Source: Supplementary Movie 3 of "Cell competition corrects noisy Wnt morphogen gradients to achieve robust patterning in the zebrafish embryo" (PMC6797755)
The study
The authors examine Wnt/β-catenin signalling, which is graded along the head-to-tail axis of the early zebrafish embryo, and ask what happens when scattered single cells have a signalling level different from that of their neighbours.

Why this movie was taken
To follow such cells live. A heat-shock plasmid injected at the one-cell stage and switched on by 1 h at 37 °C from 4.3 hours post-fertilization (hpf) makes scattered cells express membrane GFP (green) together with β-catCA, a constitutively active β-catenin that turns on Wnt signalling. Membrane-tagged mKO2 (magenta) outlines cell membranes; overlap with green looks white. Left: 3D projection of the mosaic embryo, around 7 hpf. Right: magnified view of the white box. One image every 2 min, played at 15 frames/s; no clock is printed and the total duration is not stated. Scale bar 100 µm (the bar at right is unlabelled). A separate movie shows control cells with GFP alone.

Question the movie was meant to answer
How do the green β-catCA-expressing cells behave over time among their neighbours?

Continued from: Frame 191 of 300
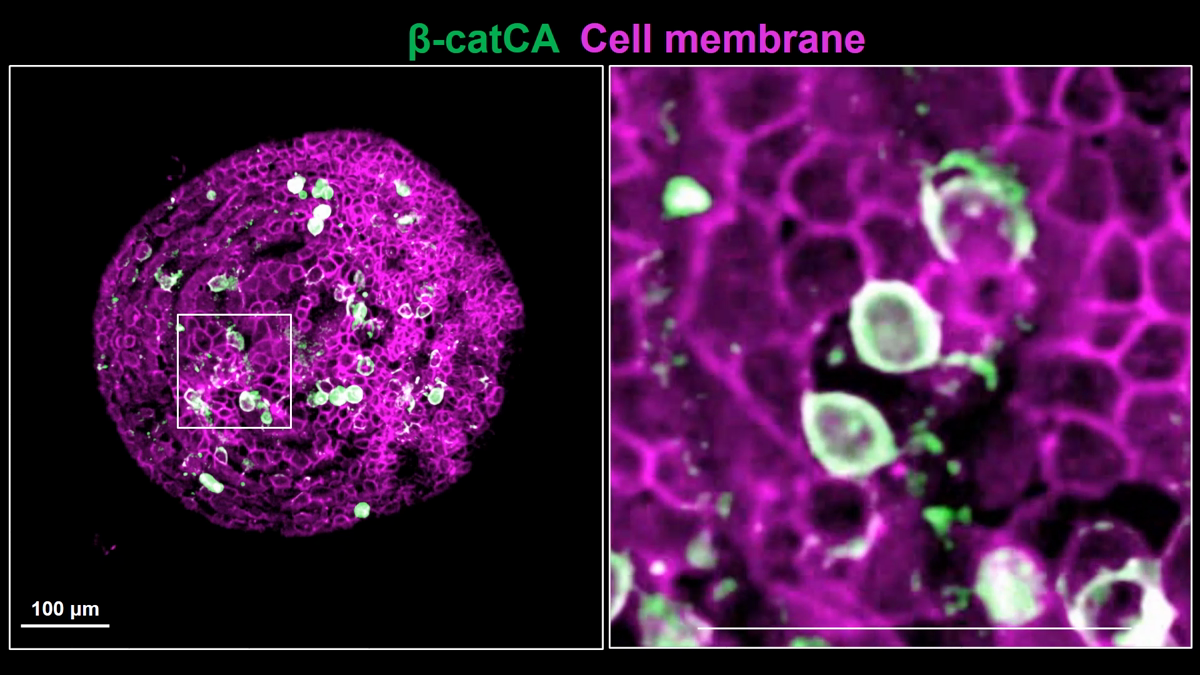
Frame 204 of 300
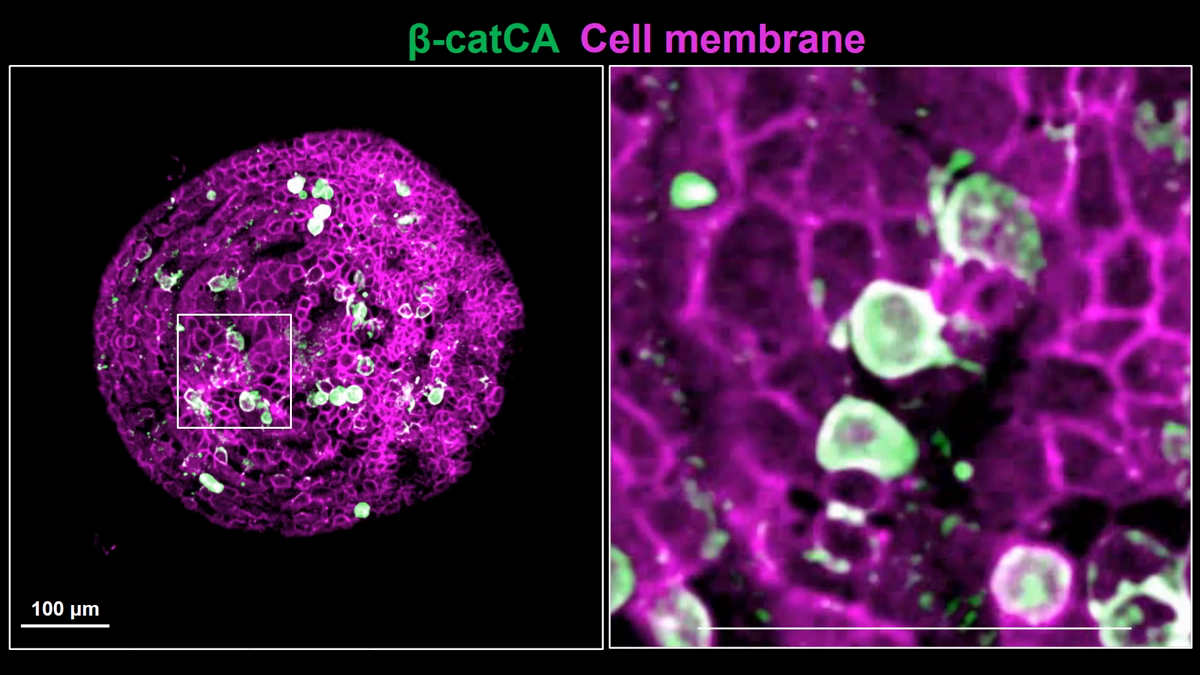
The two surviving β-catCA cells keep reshaping their surfaces, and an unlabelled neighbour beneath them probably divides. The upper cell's process lengthens toward the debris until about midway, then retracts to a short spike while a small bleb grows on its opposite side. This reversible activity fits a live, probing cell, though blebbing can also precede death. The lower cell broadens, with its lower face curving inward and GFP concentrating on the debris side, so it may be pressed by the cell below.

That unlabelled cell elongates and, late on, is replaced by two small compartments separated by a GFP-rich band. Division fits best, which would mean the partial rim I read as possible engulfment was debris or membrane beside a dividing cell; two large vacuoles remain possible.

The upper ragged expressor's GFP cap breaks into granules across its body, favouring degeneration. The shrunken cell regains an mKO2 rim around a GFP-rich core, so its marker balance is not a steady sign of death. The clump beside the pair dwindles, by clearance or drift.

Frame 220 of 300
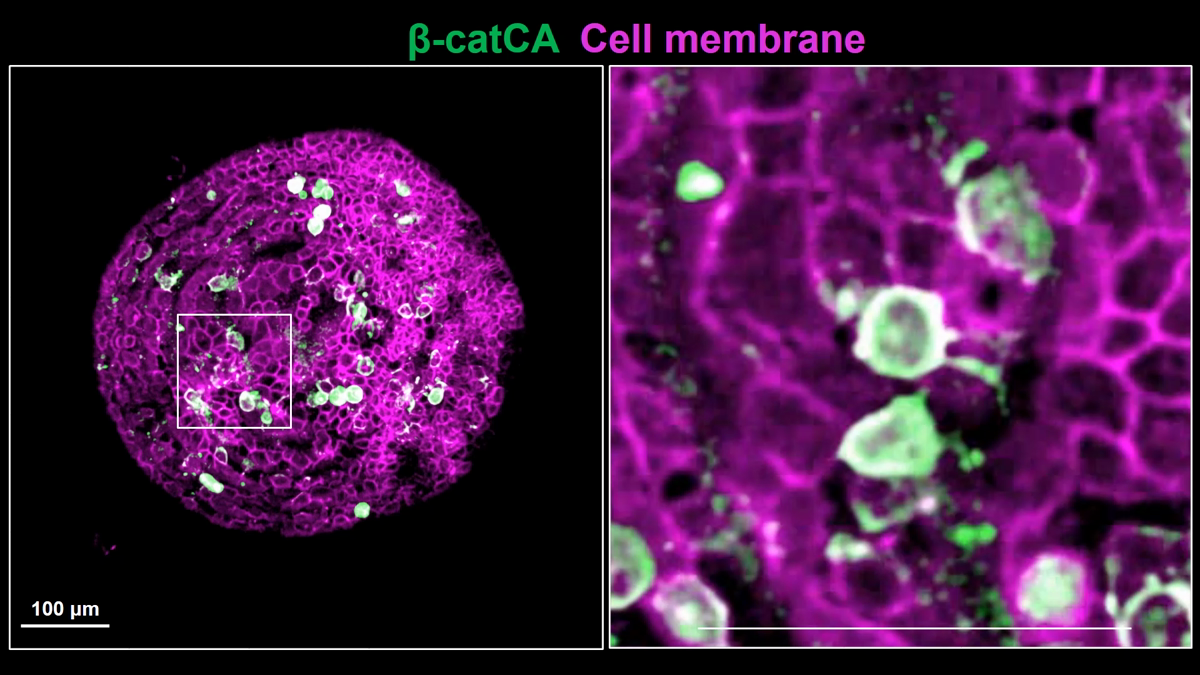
The two surviving β-catCA cells remain whole and actively probing. The upper cell draws its processes back to short stubs, then sends out a longer, forked, beaded one toward the gap, while lumpy GFP-positive blebs or fragments gather on its opposite side. This second cycle of retraction and regrowth supports a living cell, though one with an unstable surface.

The lower cell first rounds, then late on extends a thin thread to a nearby free bead. Contact is followed by the bead becoming a lobed clump beside the cell's new spikes. The survivor may be touching or capturing debris, or the thread may be old membrane tether; engulfment is not seen.

The two compartments beneath persist as separate bodies, which favours cells over vacuoles, but both carry patchy GFP rims, so my "unlabelled neighbour" label is doubtful. The shrunken cell fills with GFP again in the last few frames, so its marker balance keeps fluctuating. The ragged upper expressor remains as a granular mass, so degeneration does not bring rapid removal.

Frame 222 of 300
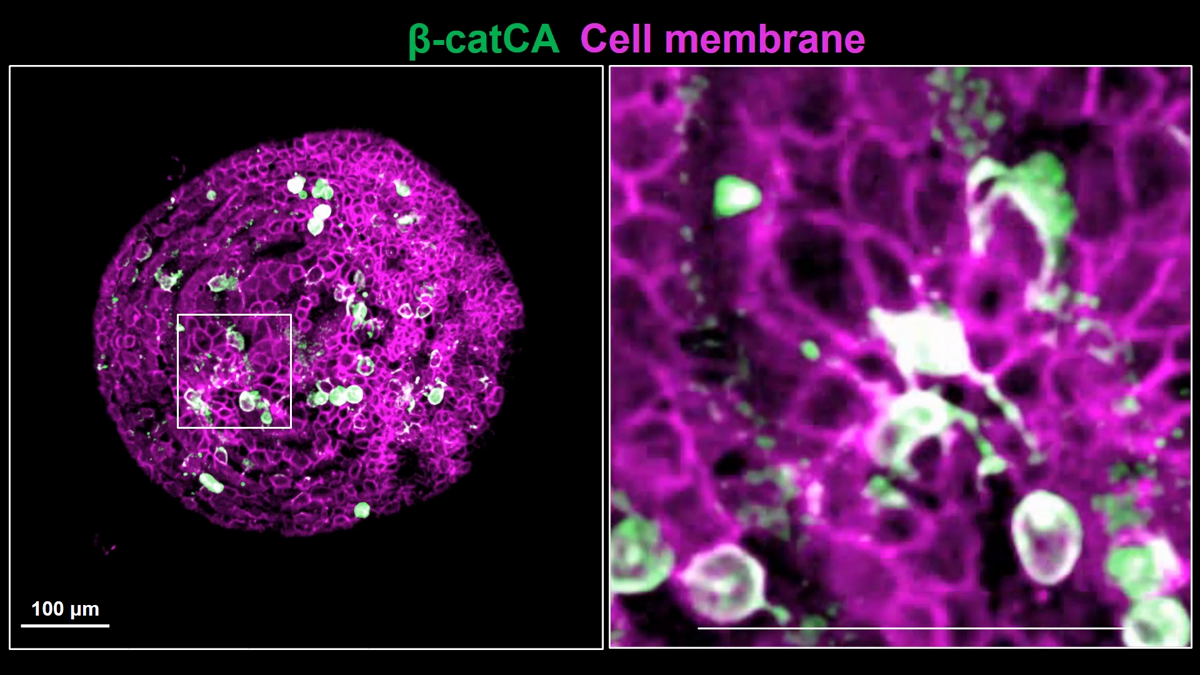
The tissue around the two surviving β-catCA cells gathers inward abruptly, the magnified replay of the first contraction described at frame 88. Neighbour membranes now radiate toward the pair, some meeting the upper cell's corners, and much of the dark gap beside it has closed. The upper cell turns from round to compact and angular, and the lower one curls around a dark compartment; both point beaded processes the same way. Pulling by attached neighbours fits the angular corners better than squeezing. Actomyosin is a guess. All of this falls within one 2-min image step, and because the surrounding tissue flows toward the focus and less so farther away, a shift in depth does not explain it.

The pair is distorted but not expelled, so the contraction does not by itself show extrusion. The ragged upper expressor becomes a lobed arch over a neighbour-like compartment, with granules beyond it, supporting draped remnants. About 12 µm from where the mKO2-rimmed cell lay, toward the focus, an oval cell has a continuous rim. That displacement fits the same cell carried by the flow, so it was probably alive.

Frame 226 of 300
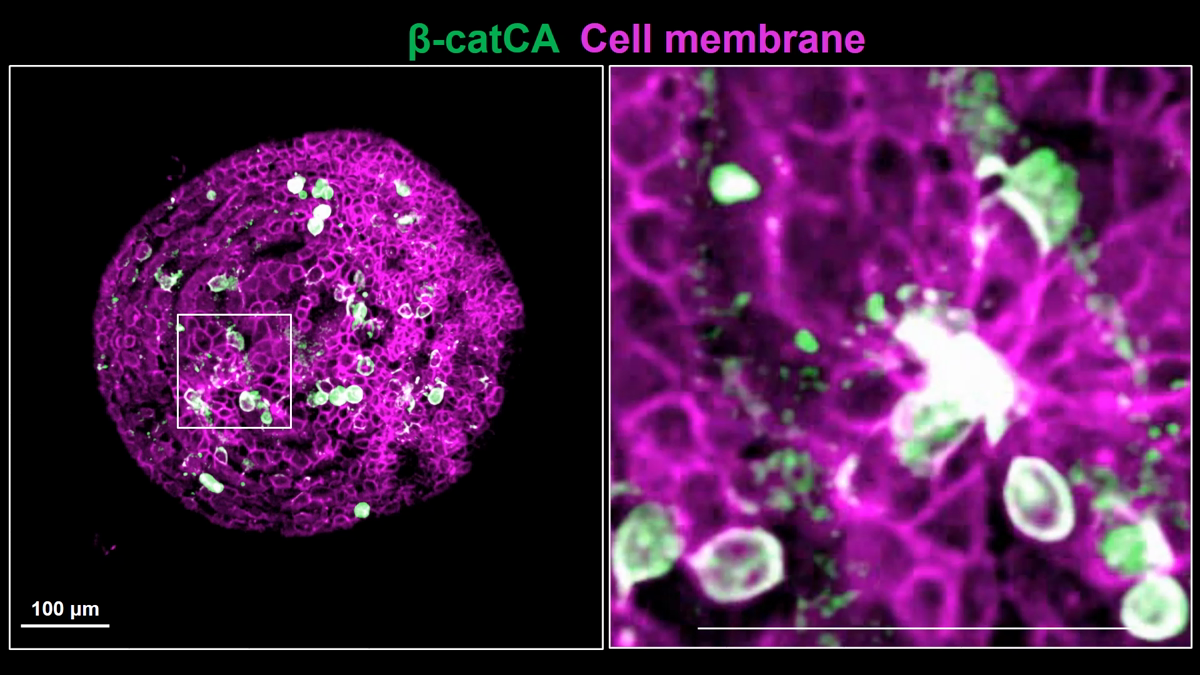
The contraction tightens, and the two surviving β-catCA cells are drawn into one compact mass. Gathering continues over the next two image steps but more slowly, so most of the shape change came at the abrupt onset. The upper cell first extends down to meet the lower one, then its slender beaded processes shorten and thicken into a single stub. The lower cell crumples, and the dark compartment it curled around narrows to a slit. The separate rims can no longer be followed, but bright overlap in projection could hide two cells, so fusion is not shown.

Neighbour membranes converge more steeply, especially on the side that held the dark gap, which fits attached cells pulling or crowding in. GFP-positive beads appear along the upper cell's opposite edge, probably blebs or early fragments, so its survival is now doubtful. The nearby oval expressor keeps a smooth, continuous rim, so the force is not distorting every expressor. The pair has still not been visibly expelled.

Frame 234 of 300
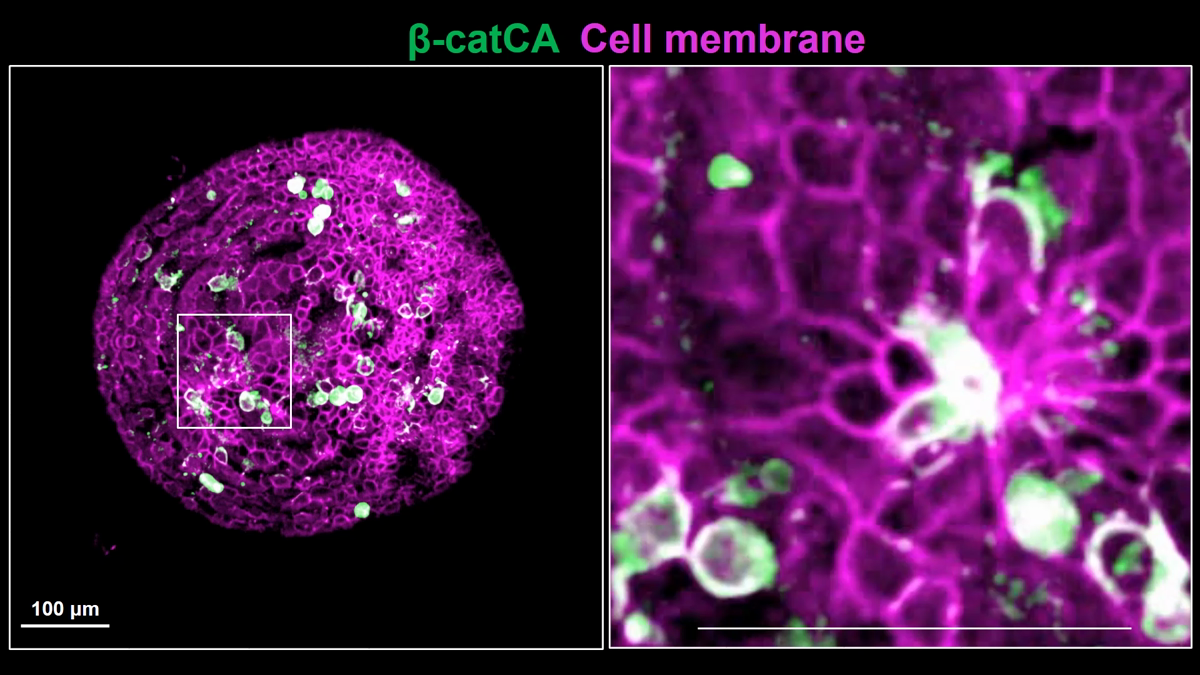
The neighbours now close a nearly complete rosette around the two β-catCA cells. Radial membranes lay mainly on one side before; during this interval, cells on the opposite side also become petal-shaped, with narrow ends at the knot. Force from all sides fits a shared contractile focus, probably actomyosin, better than a one-sided pull. The knot itself narrows and a tiny gap appears in it late, while a lower lobe regains a visible rim, so two cells or a folded one may still be there. No expulsion is visible; movement out of the sheet could be hidden in projection.

The oval expressor first points toward the knot, then abruptly fills with GFP and gains a lumpy edge, so my statement that it was undistorted no longer holds. Filling reversed in other cells, so death is unproven.

Farther out, a rim carrying both markers curves around a shrinking GFP-rich body until it nearly encloses it. This could be engulfment by another expressor, or overlap in depth. The upper degenerating expressor's granular lobe shrinks against its arch.

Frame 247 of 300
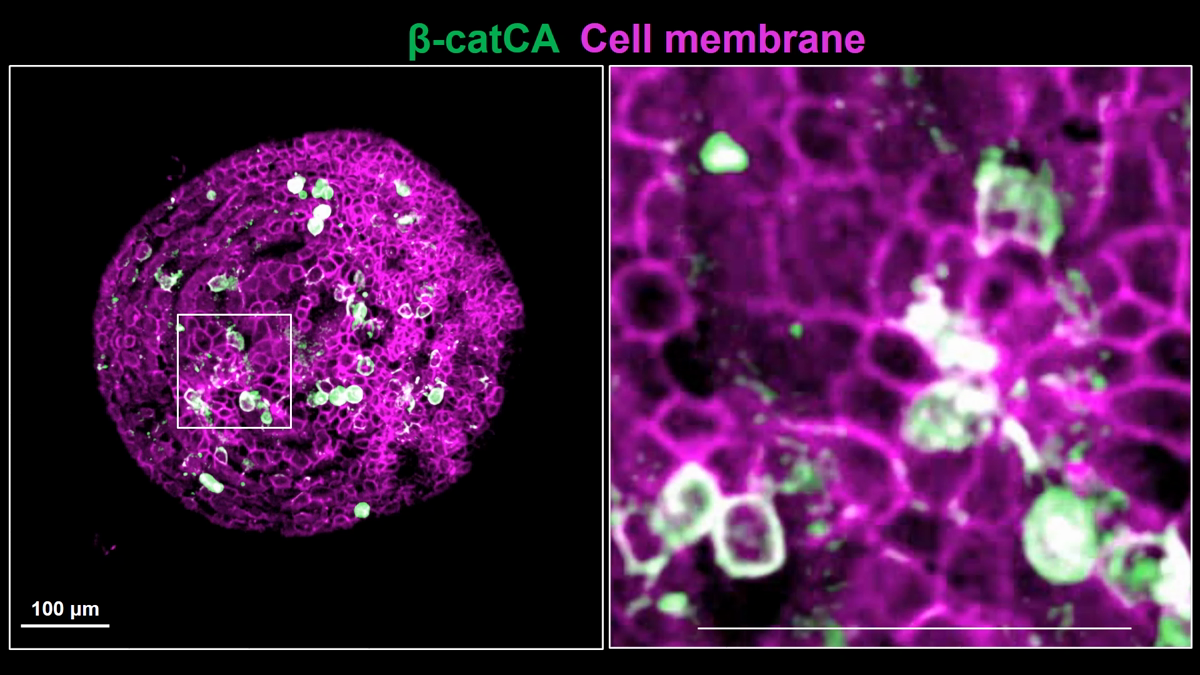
The rosette lets go, and the two β-catCA cells prove to be separate, with different fates. The lower one emerges early as an oval with a continuous rim around bright inner spots, so fusion is now unlikely, although it ends smaller and more GFP-filled. The upper one breaks into lumps and then a ragged, blebbed mass, which fits death after compression.

As the pair separates, the radial membranes still meet at an mKO2-rich focus beside the expressors. I placed them at its centre, and that now looks wrong: the contraction may run through unlabelled neighbours, or around a cell already lost from view. The focus weakens gradually, then mostly disappears near the end as neighbours regain polygonal outlines. That fits relaxing actomyosin tension, though a depth shift could sharpen the change.

Fine GFP-positive granules spread below the rosette midway, then thin, by clearance or drift. The oval expressor shrinks and re-expands, so its GFP filling was not terminal. The upper arch becomes a granular, cup-like body, weakening the draped-remnant reading.

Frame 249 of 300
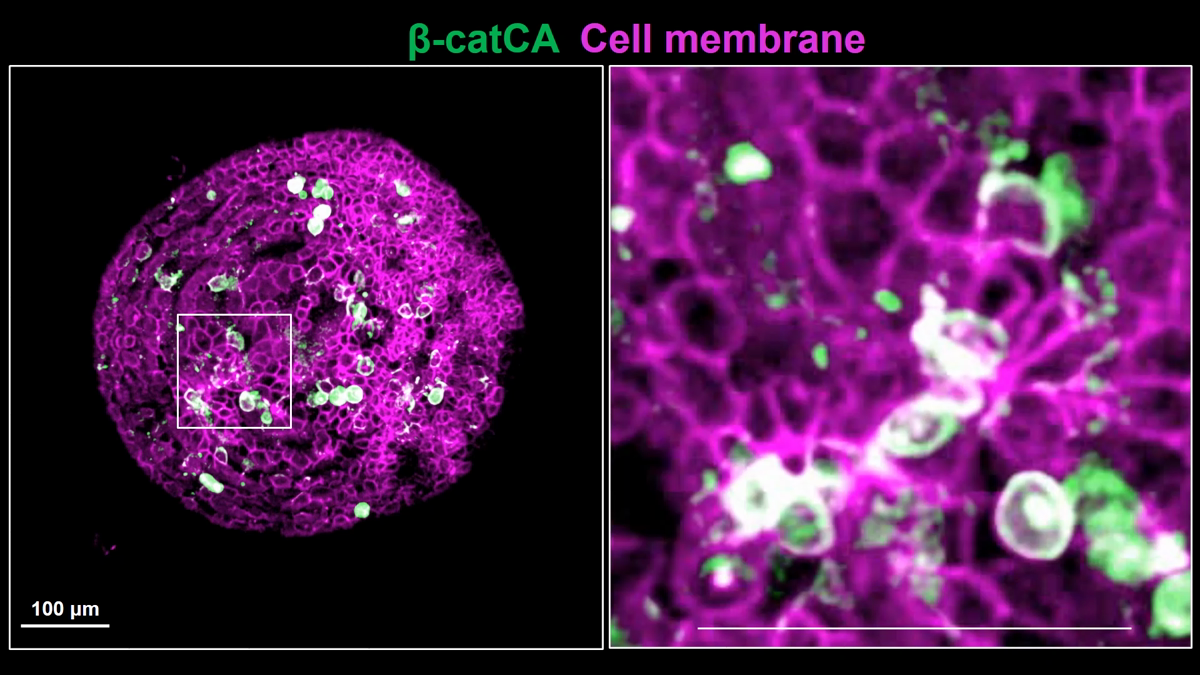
The tissue contracts again, now around the left-flank β-catCA cells, in the magnified replay of the second bout described by frame 126. Neighbours above these expressors narrow into spokes that meet along an mKO2-rich band, while the two expressors, previously separate rings, crowd into one bright mass with a rimmed lobe. A second fan converges beside the central pair, and the lower survivor, now tapered, lies between the two foci. That alignment suggests tension transmitted between them, probably by actomyosin in attached neighbours. As in the first bout, the onset falls within one 2-min image step, with tissue 40–120 µm away moving inward by about 3–5 µm, so the contraction is real, although such a jump can blur cell identities.

The upper cell of the pair shows a rim around a hollow again, so my reading of its ragged shape as death was premature. The arch also sharpens around a dark compartment with GFP-rich lobes outside, reviving the draped-remnant reading. Mixed-marker fragments lie below the band, but no cell is visibly expelled.

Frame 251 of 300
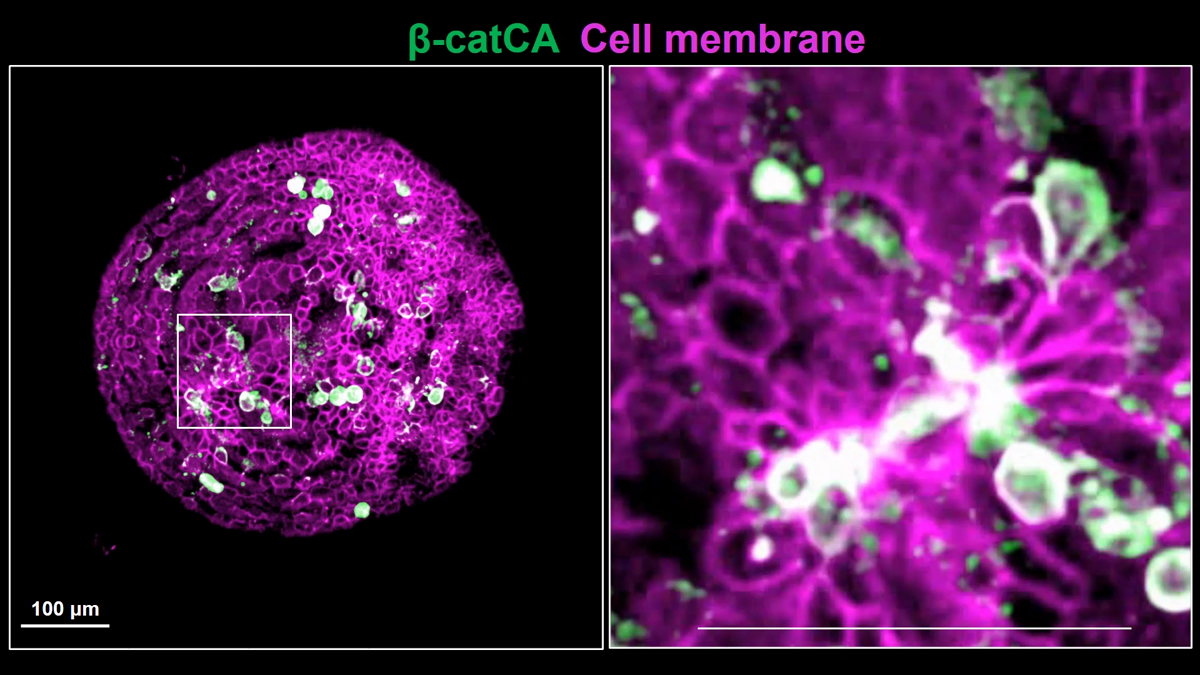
The second contraction tightens into two linked foci, and β-catCA cells as well as neighbours are now drawn toward them. Beside the central pair, long, narrow neighbours fan into one intensely bright knot. The upper cell collapses to a compact, stubby mass, losing the hollow that had made me doubt its death, though overlap in projection could hide that hollow. The lower survivor stretches into a streak between the knot and the left-flank mass, which supports tension carried between the foci, probably by actomyosin in adherent cells.

Spokes now also reach the left-flank mass from below, where its rimmed lobe tapers to a point, so that pull is no longer one-sided. The upper arch becomes a GFP-filled teardrop with its tip toward the knot, which fits a whole, attached cell better than draped remnants, if it is the same object. The oval expressor turns angular but keeps its rim. The mixed-marker fragments below the band largely disappear, by displacement, clearance or a depth shift; no expulsion is visible.

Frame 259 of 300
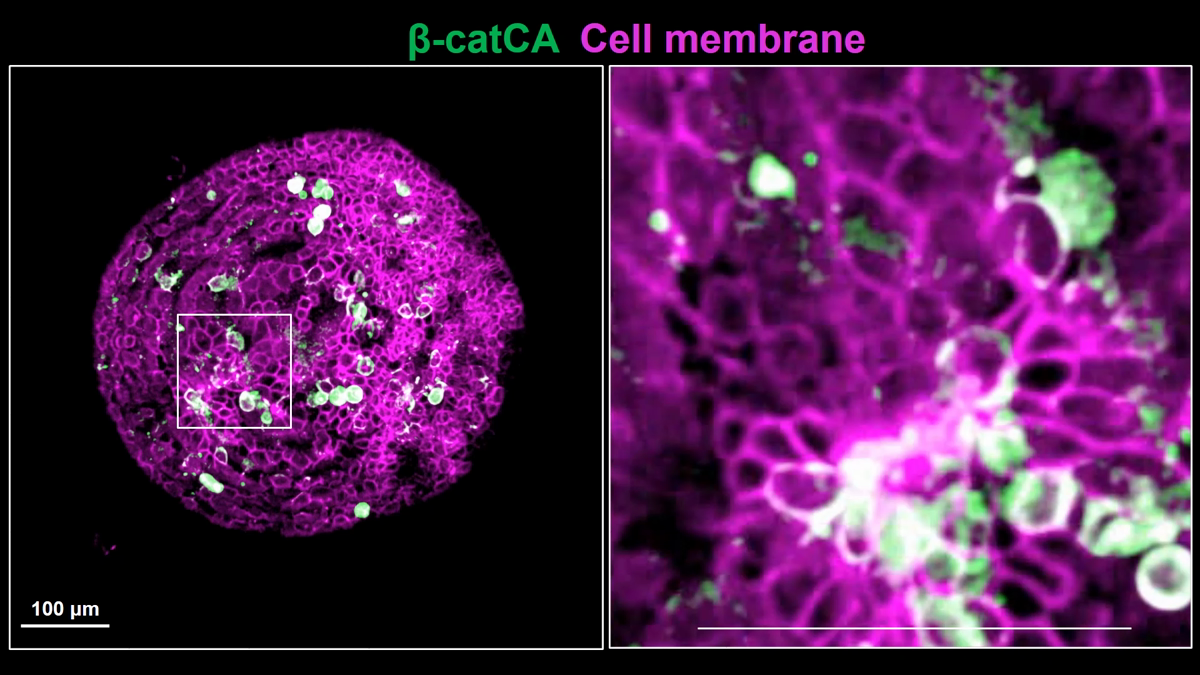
The contracting band now breaks up the β-catCA cells gathered in it. The two foci first fuse as the lower survivor thickens into a bright arch between them. By the last few frames this arch has broken into mKO2-rich pieces, while lumpy GFP-rich bodies accumulate along its lower side. That fits cells fragmenting under compression, perhaps with pieces squeezed out of the sheet, but expressors carried in or a depth shift could contribute, and expulsion is not resolved.

Not every expressor is destroyed. The left-flank lobe opens into a clear ring, then tapers toward the band, as an attached cell under pull would, and the oval expressor keeps its rim. Where the upper cell had collapsed, a GFP-marked rim now surrounds an mKO2-lined compartment, either that cell re-expanding or its membrane draped over a neighbour.

The teardrop I called one attached cell separates into a granular GFP ball and a rimmed compartment, so that reading was probably wrong. Spokes persist on several sides, so tension has not fully relaxed.

